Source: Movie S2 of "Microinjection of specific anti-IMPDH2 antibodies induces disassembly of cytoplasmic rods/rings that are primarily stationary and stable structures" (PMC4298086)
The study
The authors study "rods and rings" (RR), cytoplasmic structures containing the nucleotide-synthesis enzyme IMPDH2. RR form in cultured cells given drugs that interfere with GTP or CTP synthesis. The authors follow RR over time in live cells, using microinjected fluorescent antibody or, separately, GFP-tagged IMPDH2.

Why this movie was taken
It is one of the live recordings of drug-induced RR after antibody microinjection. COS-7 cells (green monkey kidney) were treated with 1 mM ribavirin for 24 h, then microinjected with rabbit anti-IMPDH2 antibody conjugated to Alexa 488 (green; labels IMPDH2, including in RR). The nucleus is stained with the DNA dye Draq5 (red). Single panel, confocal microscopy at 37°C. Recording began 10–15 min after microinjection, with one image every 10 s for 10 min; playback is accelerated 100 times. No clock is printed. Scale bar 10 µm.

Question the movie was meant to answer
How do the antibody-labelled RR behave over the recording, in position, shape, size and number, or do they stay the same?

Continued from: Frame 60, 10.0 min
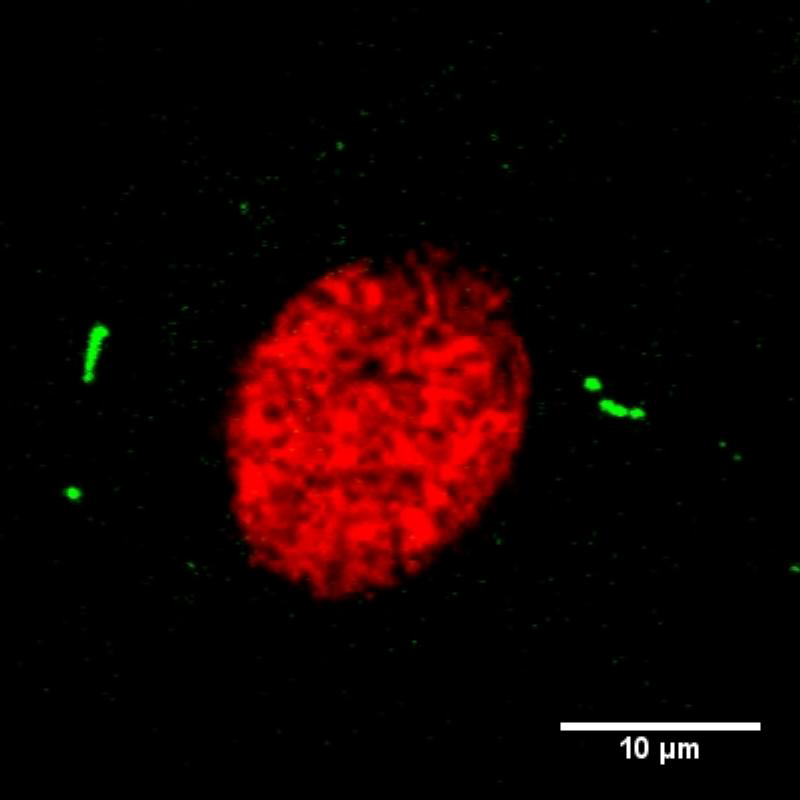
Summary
IMPDH2 catalyses the rate-limiting step toward GTP. Ribavirin, once phosphorylated, blocks it, and other work shows that IMPDH octamers then stack into filaments that bundle into rods and rings [PMC7018514]. This cell begins with seven antibody-labelled cytoplasmic rods and no clear ring. From 0 to 1.7 min the thinner rods bow, kink and straighten like elastic bundles. By 2.9 min the short rod beside the thick one and one rod above the nucleus have compacted to bright spots. At 4.6 min that upper spot divides, and its brighter part moves away. The double-bent rod necks at 4.9 min and has a gap at its bend by 5.3 min, which is weakly bridged at 5.6-5.9 min and then reopens. A second gap, at about 7.0 min, becomes a neck and refills by 9.3 min. The thick rod keeps its width, but its visible length falls from nearly 6 to about 3 µm, mostly before 6.6 min. Movement through a single optical section explains part of this, but breakage and partial loss of IMPDH2 are likely enough that they cannot be set aside.

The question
The movie answers this partly: the rods do not stay the same. Position: several rods and the nucleus drift together by about 1.5 µm, so much of the movement is shared, but spots above the nucleus move several micrometres on their own. Shape: the thin rods flex (0.5-1.7 min). Size: visible length falls in nearly every rod (compare 0.0, 2.9, 5.3 and 10.0 min), and labelled signal falls by about 40% after 0.5 min, mostly between 3.6 and 6.6 min. Number: no original rods fuse, and some signal, often faint, remains near most original sites, but the bowed and double-bent rods probably divide. In the study's companion recordings, an antibody-labelled rod in another ribavirin-treated cell and a GFP-IMPDH2 structure keep their shape, whereas an antibody-labelled rod in mycophenolic acid breaks into pieces that then move away. This cell lies between those outcomes. Images come effectively every 20 s, because alternate ones average their neighbours.

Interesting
1. The thick rod loses visible length at both ends, by about half overall, then holds near 3 µm. Its width and peak brightness stay constant, so uniform bleaching is an unlikely sole cause, and much of the shortening comes after the Draq5 pattern has settled. Tilt could do this, as could IMPDH2 leaving the ends. I am confident of the apparent shortening but not its cause. Time-lapse z-stacks with a bleaching control, and photobleaching recovery of GFP-IMPDH2 at rod ends, would separate them.

2. The double-bent rod gaps and refills near the same places, which may mark flexible joints between shorter rods joined end to end, or weak points where antibody-bound bundles come apart. My confidence is low to moderate. Fast volumetric imaging, then super-resolution or electron microscopy of the same rod, would show whether filaments cross the gaps.

3. Above the nucleus, a compact IMPDH2 spot moves outward by nearly 3 µm between 9.0 and 9.7 min, and another moves away from the bowed rod's remnant after 4.6 min. Mobile fragments are the simplest reading, though sliding arched rods are not excluded. Volumetric tracking with and without actin or microtubule inhibitors would test what moves them. Injecting a non-binding antibody, or anti-IMPDH2 Fab fragments, into cells with GFP-IMPDH2 rods would test whether the antibody itself breaks the rods.

